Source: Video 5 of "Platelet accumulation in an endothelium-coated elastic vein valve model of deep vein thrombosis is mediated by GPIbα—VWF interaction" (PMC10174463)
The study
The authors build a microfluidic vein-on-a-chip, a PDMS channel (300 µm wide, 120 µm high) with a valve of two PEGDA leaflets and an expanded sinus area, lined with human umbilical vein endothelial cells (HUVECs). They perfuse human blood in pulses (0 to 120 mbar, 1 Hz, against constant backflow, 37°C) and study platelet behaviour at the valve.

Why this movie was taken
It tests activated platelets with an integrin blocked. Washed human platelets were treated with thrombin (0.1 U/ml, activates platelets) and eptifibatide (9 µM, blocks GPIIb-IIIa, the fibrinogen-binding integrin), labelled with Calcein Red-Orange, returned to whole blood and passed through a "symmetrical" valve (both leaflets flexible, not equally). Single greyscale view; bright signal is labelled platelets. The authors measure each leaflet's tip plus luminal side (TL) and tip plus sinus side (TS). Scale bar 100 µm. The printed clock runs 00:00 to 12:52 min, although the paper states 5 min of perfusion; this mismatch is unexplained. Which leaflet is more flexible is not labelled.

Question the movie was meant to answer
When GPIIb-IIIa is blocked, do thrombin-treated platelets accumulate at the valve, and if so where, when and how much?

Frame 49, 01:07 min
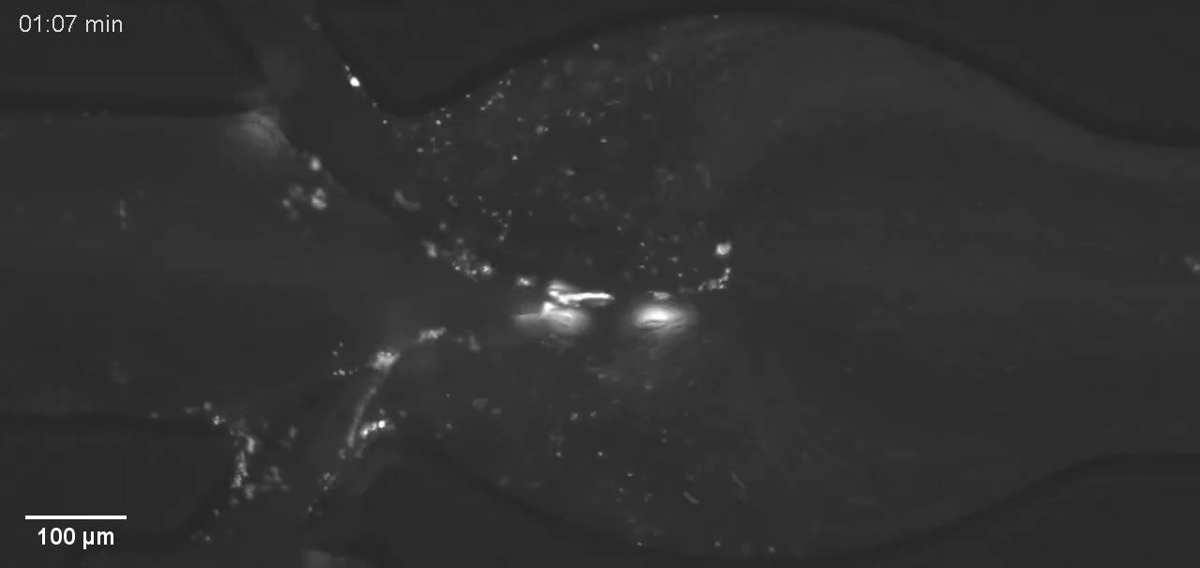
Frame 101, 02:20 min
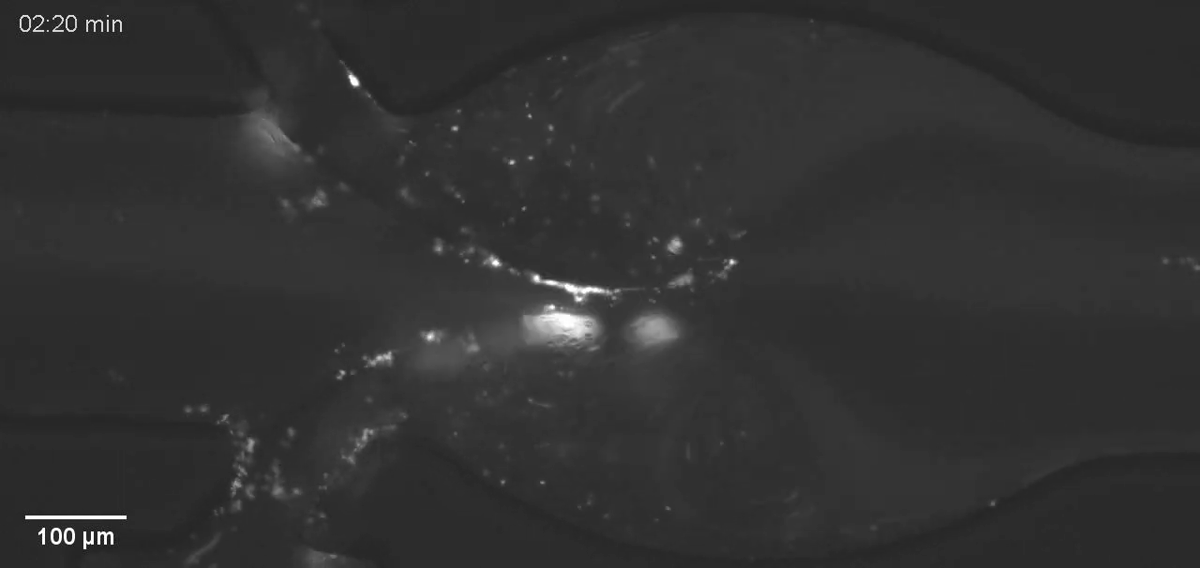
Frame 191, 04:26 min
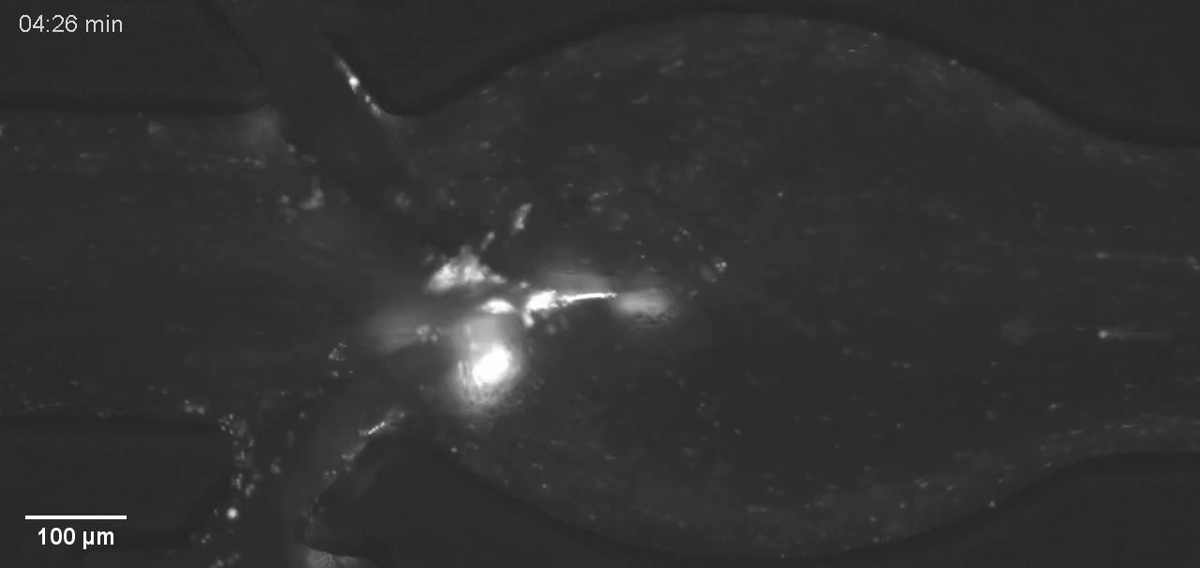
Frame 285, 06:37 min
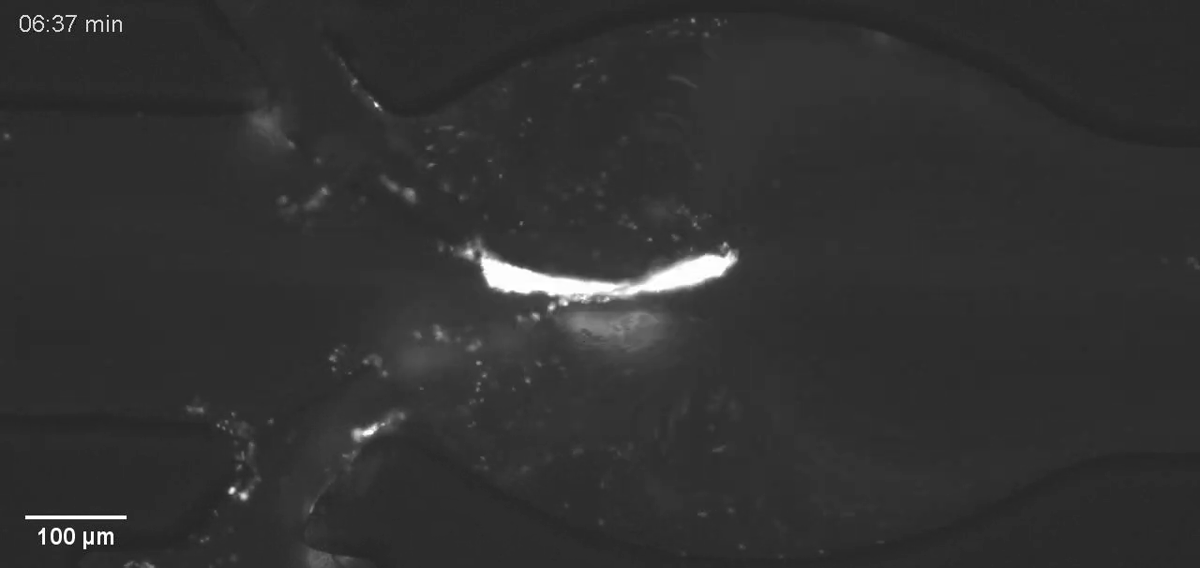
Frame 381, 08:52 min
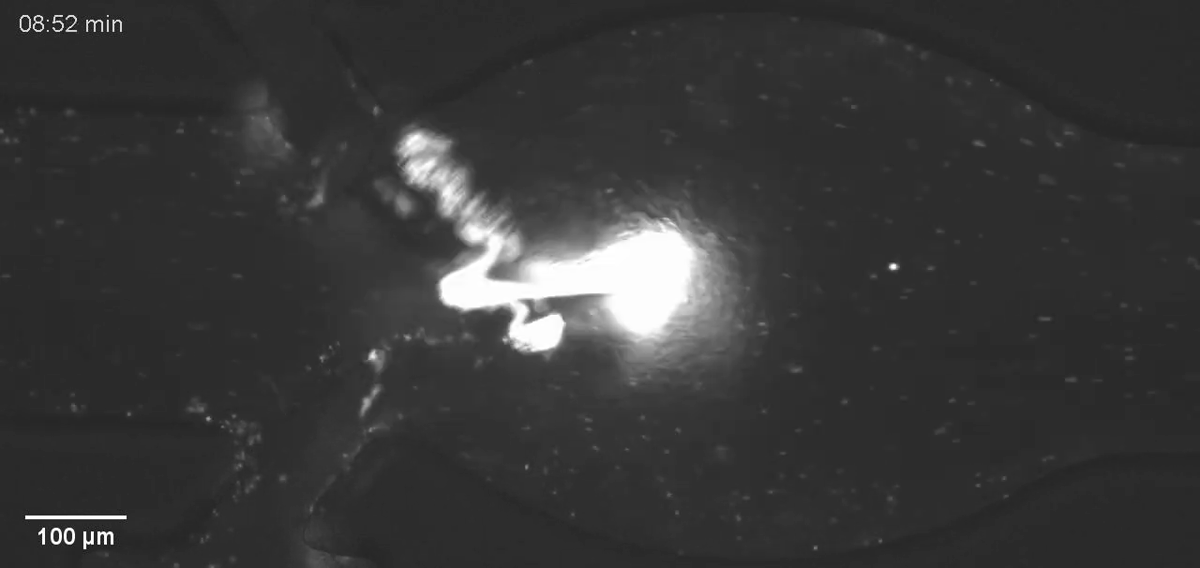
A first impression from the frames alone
The platelet strand flips upstream through the closing valve, while small platelet clusters at the upper leaflet's far end stay downstream. Seen: in fast flow the strand runs about 250 µm downstream and ends beside a small group of platelet spots (frames 206, 237, 285). In slow flow (221, 253, 300) it becomes a knot with a tail pointing upstream. The small spots and the hazy lens between the leaflets stay downstream. From frame 49 these spots already shift a few tens of µm with the cycle, so they probably sit on moving leaflet material. Inference: the strand is a separate flap anchored partway along the leaflet and peels off the distal leaflet each cycle. This weakens the leaflet-prolapse reading in note 8. The tail could be carried by leak or squeezed upstream as the leaflets come together, so its position reports how closure proceeds. It stays downstream near frame 269 and no longer flips at 332, so the behaviour ends as the mass grows and gains a sinus-side coat.

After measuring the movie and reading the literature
Platelet strand swings upstream when the valve closes
In one vein-valve chip, a strand of platelets hinged near one leaflet flipped upstream through the valve opening in 9 of 10 filmed closures, its end moving up to about 0.4 mm between two frames, while platelet spots at the leaflet's far end moved only about 25 µm.

The flip is real, in one chip. When the valve is open, a bright platelet strand lies along the inner side of the upper leaflet. When the valve closes, its free part swings round a hub near x 470 and points upstream. This happened in 9 of the 10 closures filmed from start to finish. In one step, between frames 258 and 259, the end moved 418 µm.

What could not be tested comes first. There is no brightfield or depth view here, and the whole flip fits between two frames. I cannot say whether the closing leaflets squeeze the strand out or reversed flow drags it, nor see the leaflet edge under it.

The leaflet itself probably does not turn over. Platelet spots at its far end move about 25 µm per cycle, and a spot group in the lumen hardly moves, so the end spots are on moving material rather than glass. Sister chips show long thin leaflets, which fits a strand peeling off the distal leaflet. But the visible band fades near x 530, so the end spots may sit on a sheet beyond a shorter leaflet.

Reversed flow is present. While the valve is closed, platelets drift upstream on both sides in all four bursts tested against controls. Some matches looked still, and an earlier, less controlled test of a later burst gave no direction upstream of the valve. The later drift is far slower than the flip. A short closing surge followed by reflux is my inference.

Two tests went partly against me. The flip is detected at low thresholds but missed at high ones, where the strand breaks up, and the strand's area is equal in both states only at low thresholds. The case for one body rests on the fixed hub and the repeats. Also, one closure (269) did not flip although the pulse continued; a loose clump was passing.

Both the start and the end of the behaviour fall on joins between bursts. The first reader's idea that growth ends it is compatible with the larger mass after frame 302 but was not filmed.

None of five other movies showed a flip in the frames examined; the rod in the thrombin-only movie slides and changes shape without inverting. One chip against one chip cannot show a drug effect.

The source paper says masses stay anchored but does not describe the motion; Figures 3 and S1 show stills and areas only. The nearest paper reports clots that detach from valve tips. What is left as new is a modest case: a clot that inverts through the closing valve and stays attached.

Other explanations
1. Leaflet everts upstream: about 7%. Against: end spots about 25 µm, other leaflet-side spots about 30-40 µm. For: distal leaflet edge not visible in this movie.
2. Squeezing by the leaflets as the main cause: about 25%. For: completed within one frame, at closure. Against: reflux measured on both sides in these bursts. Both may act.
3. Leaflet ends nearer x 530-600 and the far spots sit on a sheet or fibres beyond it: about 20%. For: the thick band fades near x 530. Against: long thin blades in Videos 1, 2 and 4. The flip would stand; 'peels off the distal leaflet' would not.
4. Passing clump or join artefact: under 3%. Nine repeats inside bursts around one hub.
5. End spots on glass: under 5%. They move every cycle; a lumen group does not.
The missed flip coincides with a loose clump passing (frames 262-272): one event, cause untested.

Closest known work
PMC7497694 (opened, long passages): same group's earlier PEGDA valve chip with pulsed whole blood. A platelet aggregate grows at stiff valve tips, detaches (after 93 s in the example) and reforms; the authors say flexible valves reacting to flow direction can detach platelets, and discuss forward and back flow. Same: valve-tip clots moved by pulsatile flow. Left as new: a clot held at one end that inverts through the closing valve without detaching, 9 of 10 closures in one chip. PMC10174463 (source, opened): same movie, motion not described. Abstract openings only, not opened: PMC8154379 (spinning thrombus, basilar artery), PMC7212745 and PMC12670957 (free-floating carotid thrombus, attached at one end), PMC6863762 (VWF strands and nets). Four searches found no closer case.

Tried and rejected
Plain cross-correlation for flow was swamped by static background; per-phase background removal was weak and noisy. A pooled version had no usable upstream-lumen pairs in three bursts and equal counts in burst 455-500; the mismatched-cycle version is the one used. Open-phase flow could not be tracked. The distal leaflet outline was not recovered. NCC for the tip cluster gave a false match, so per-frame maxima were used; these jumped once, at frame 282 (759,276), and hopped between spots in the earlier burst (frames 53-58, 63, 68). Threshold 150 split the thin strand in burst 200-250; 110 was used there. The claim that area is conserved was weakened after the threshold test. The same scan was uninformative in Videos 1-3, where it jumped between small objects. Figure 3B panels could not be matched to movie frames.

